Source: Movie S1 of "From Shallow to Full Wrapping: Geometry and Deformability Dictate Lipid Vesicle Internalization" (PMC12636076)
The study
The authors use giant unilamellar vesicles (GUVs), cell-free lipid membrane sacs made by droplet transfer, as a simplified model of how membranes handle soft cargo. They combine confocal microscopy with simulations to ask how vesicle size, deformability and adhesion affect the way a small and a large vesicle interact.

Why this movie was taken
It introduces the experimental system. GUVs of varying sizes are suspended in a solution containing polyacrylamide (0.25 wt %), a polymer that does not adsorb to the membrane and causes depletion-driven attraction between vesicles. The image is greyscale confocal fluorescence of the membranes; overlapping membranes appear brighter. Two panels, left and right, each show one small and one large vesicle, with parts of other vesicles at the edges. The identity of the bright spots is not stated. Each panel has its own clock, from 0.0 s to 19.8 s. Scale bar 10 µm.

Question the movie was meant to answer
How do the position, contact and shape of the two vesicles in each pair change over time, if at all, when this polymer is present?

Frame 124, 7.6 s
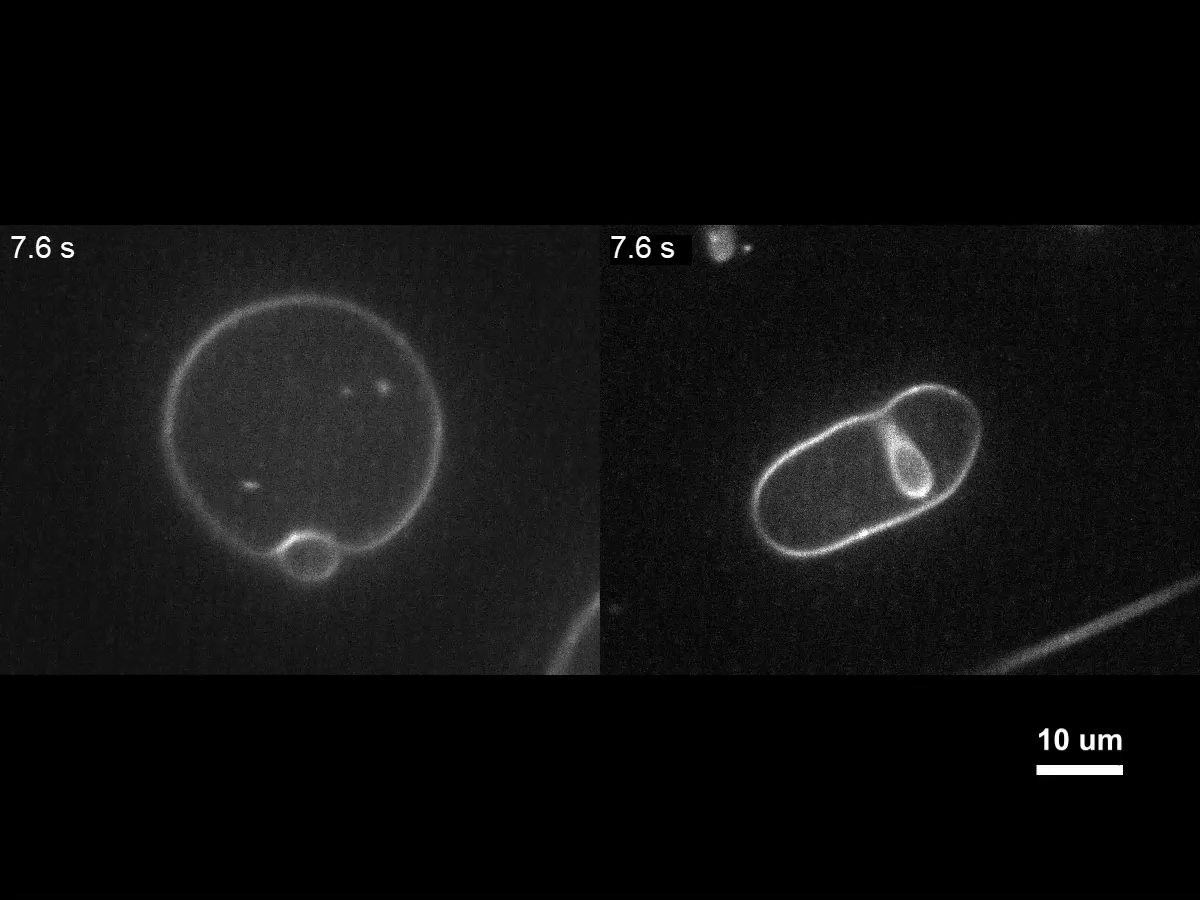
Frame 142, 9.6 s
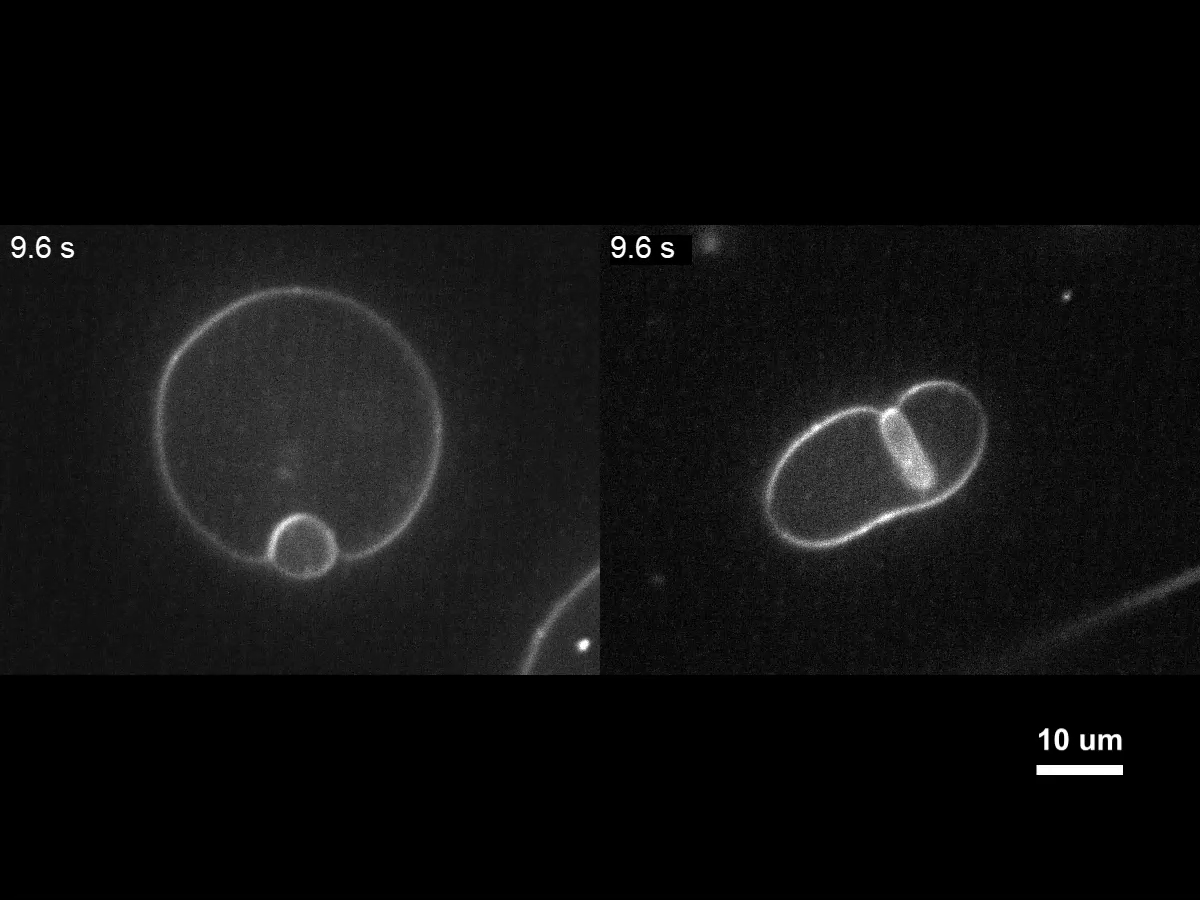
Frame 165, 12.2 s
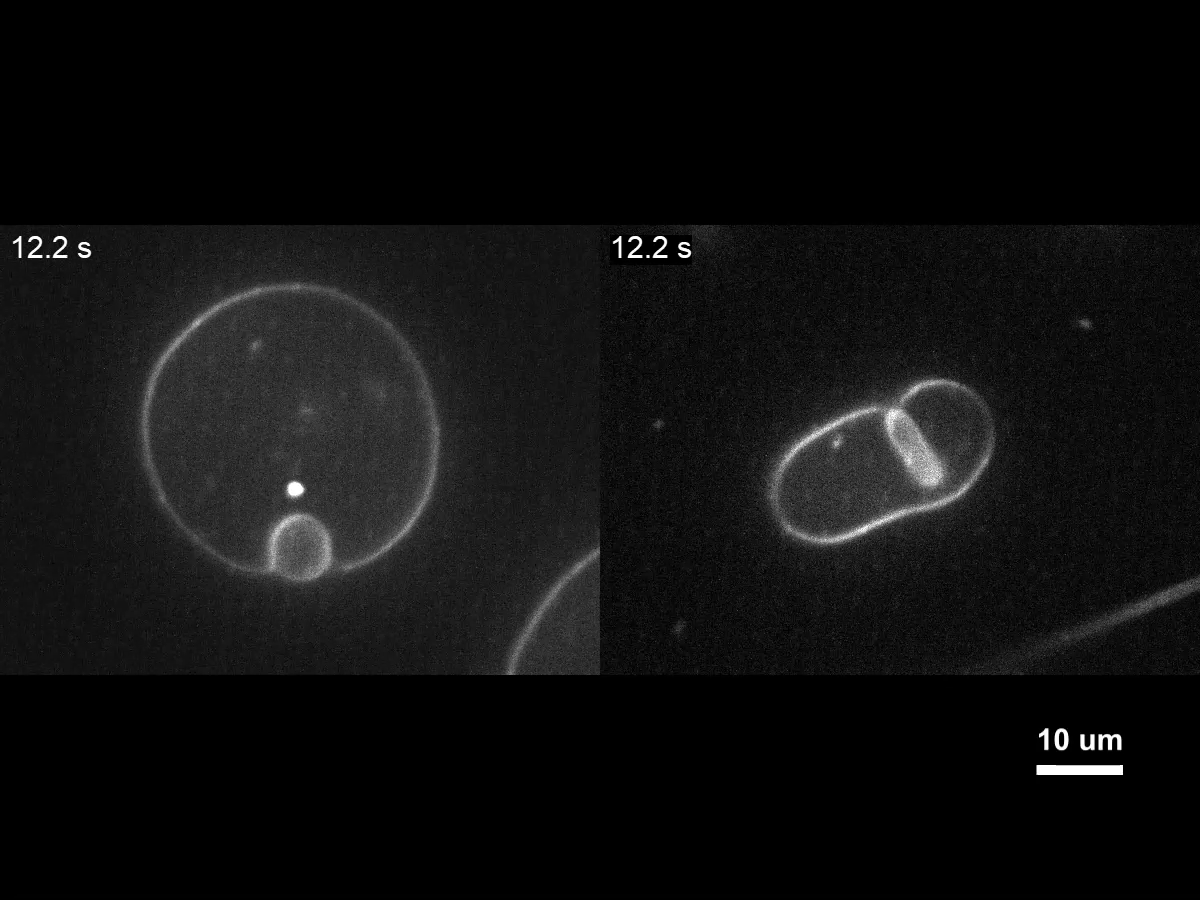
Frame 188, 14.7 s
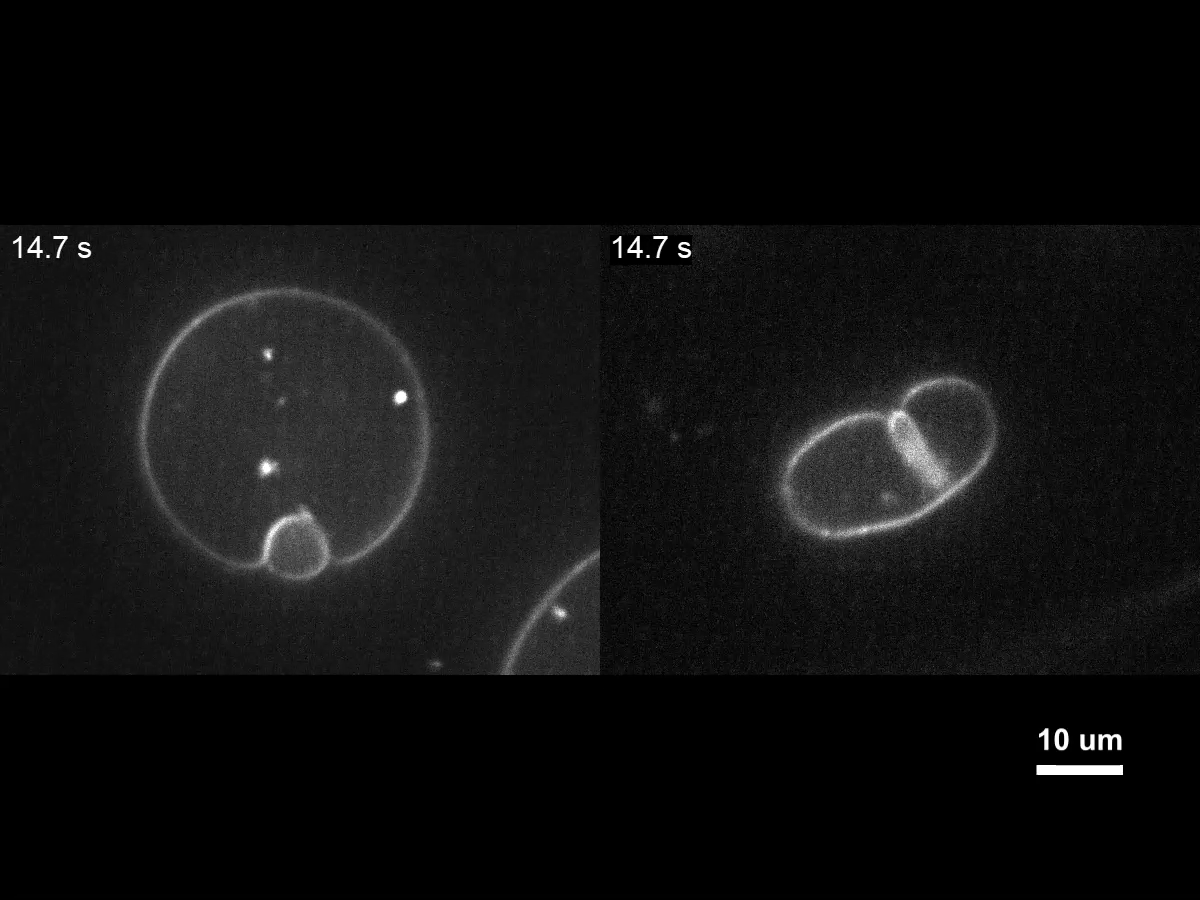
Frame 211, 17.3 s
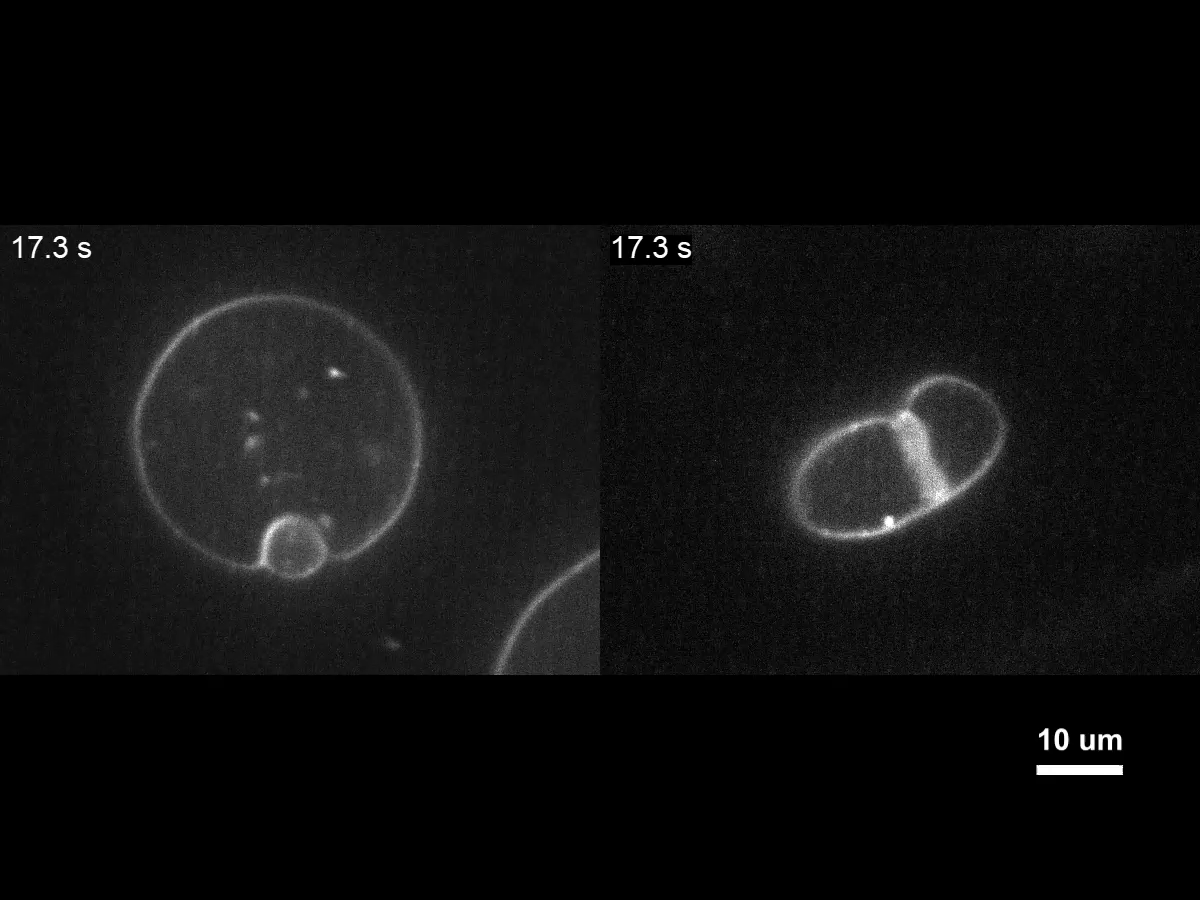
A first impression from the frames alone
A nearly round cargo stalls at about three quarters wrapped with an open cap. Seen: wrapping deepens from 7.6 to about 12 s, then depth and exposed cap hardly change to 19.8 s while the host outline smooths. Inference: the host may run short of spare area so tension opposes closure, or bending at the mouth gives a barrier. A slow approach to closure is not excluded.

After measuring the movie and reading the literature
Small vesicle stops before being fully swallowed
A small lipid vesicle sinks into a larger one within a few seconds and then stays about two-thirds wrapped for the last 8 s, the partly wrapped state that the authors already name and put down to the large vesicle lacking spare membrane.

What is not shown comes first. The cause of the stop was not tested in this pair: one confocal plane gives neither membrane tension nor host area, and my one independent area check came out against a simple account. If the host began as a spheroid with the needed slack, its outline before contact should have been 18.8 µm in radius or 14 by 22 µm; it was 17.6 by 16.6 µm falling to 16.7 by 16.3 µm. A section away from the equator could explain this, but it is not support.

The plateau itself is real, in 1 of 1 nearly round cargo in the movie. The small vesicle sinks quickly between about 6 and 8.5 s, reaches 0.89 of its length inside the host by 8.5-10 s, and from 12 s holds at 0.94 with a slope indistinguishable from zero. The points where host membrane leaves the cargo settle at 68-72° from the outward axis, a wrapped fraction of 0.65-0.68, peaking at 0.72 around 10-12 s. The finer outline modes of the host fall about two- to three-fold; the elliptical mode does not fall cleanly. Both vesicle sections are small at 7.6-8.5 s, so some of the later deepening may be vertical motion.

The measure sees completion where it happens: in S3 the cargo passes fully inside the host circle within about 4 s of touching. S2 also closes. Only S5, 1 of 4 other movies, shows a comparable deep-wrapped stop. There, depth is steady before UV and the cargo moves inward once UV adds membrane. That is close to the test the first reader proposed, on another pair.

The best account remains shortage of host area: by the paper's equation 7, full wrapping needs a host reduced volume below 0.92-0.93, and the stalled shape gives about 0.95, though this assumes a spherical outer host. Bending at the mouth is less likely at about 5.8 bendocapillary lengths. Slow closure beyond 8 s is not excluded.

None of this is new. The movie's title card says '(partial) engulfment', the legend says both pairs become partially wrapped, the text gives the area explanation, and Fig. 4 and Fig. S6 show light-driven resumption. Condensates and rods show the same dependence on spare area or tension. Left over is the depth-time curve of one pair.

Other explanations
Bending cost at the mouth (about 12%): the paper has 1 outlier kept partial at cargo/length ratio 3.0. Against: ratio about 5.8 here, highest plotted threshold 5.1, but that plot is for host reduced volume 0.75.
Very slow closure (about 8%): 8 s of plateau only; slope interval includes zero, upper end 0.010 per s; contact angle does not narrow.
Focus or projection effect producing the plateau itself (about 3%): a section shift is likely at 7-9 s, but from 12 s the cargo size is steady and both host branches and the exposed cap are visible.
Pinning by bright spots (about 2%): spots pass near the cargo; not tested.

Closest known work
Nearest: PMC12636076 (source; main text to its last section and figures opened): same movie, same state, same general explanation; what is left is only the depth-time curve of one pair.
PMC11187966 (opened, passages): condensate engulfment, partial or complete, depends on vesicle excess area and relative size; UV area increase drives it. Differs: liquid cargo.
PMC11025115 (opened, passages): polyacrylamide depletion, rods; high-tension vesicles stay partial, low-tension ones with excess area wrap fully. Differs: rigid cargo.
PMC9933614 (not opened, abstract opening only): theory of vesicle-like deformable particles at membranes.

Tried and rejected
Two early circle-fit passes lost the cargo before contact and underfitted it at 7-9 s; replaced by axis profiles and branch angles. Doubled-membrane brightness is left-right asymmetric and was not used for wrapped fraction. The 0.99 at 10-12 s is not claimed as overshoot (noisy host fit). Late S3 cargo fits are unstable (1.19-1.55); only 'passes 1' is used. S5 inner-depth values after about 14 s are not used, because the cargo moves off the fixed axis. Independent spheroid area check failed to confirm area limitation. My first version rated the cause 'supported' and counted 3 of 4 movies as repeats; both were too generous.

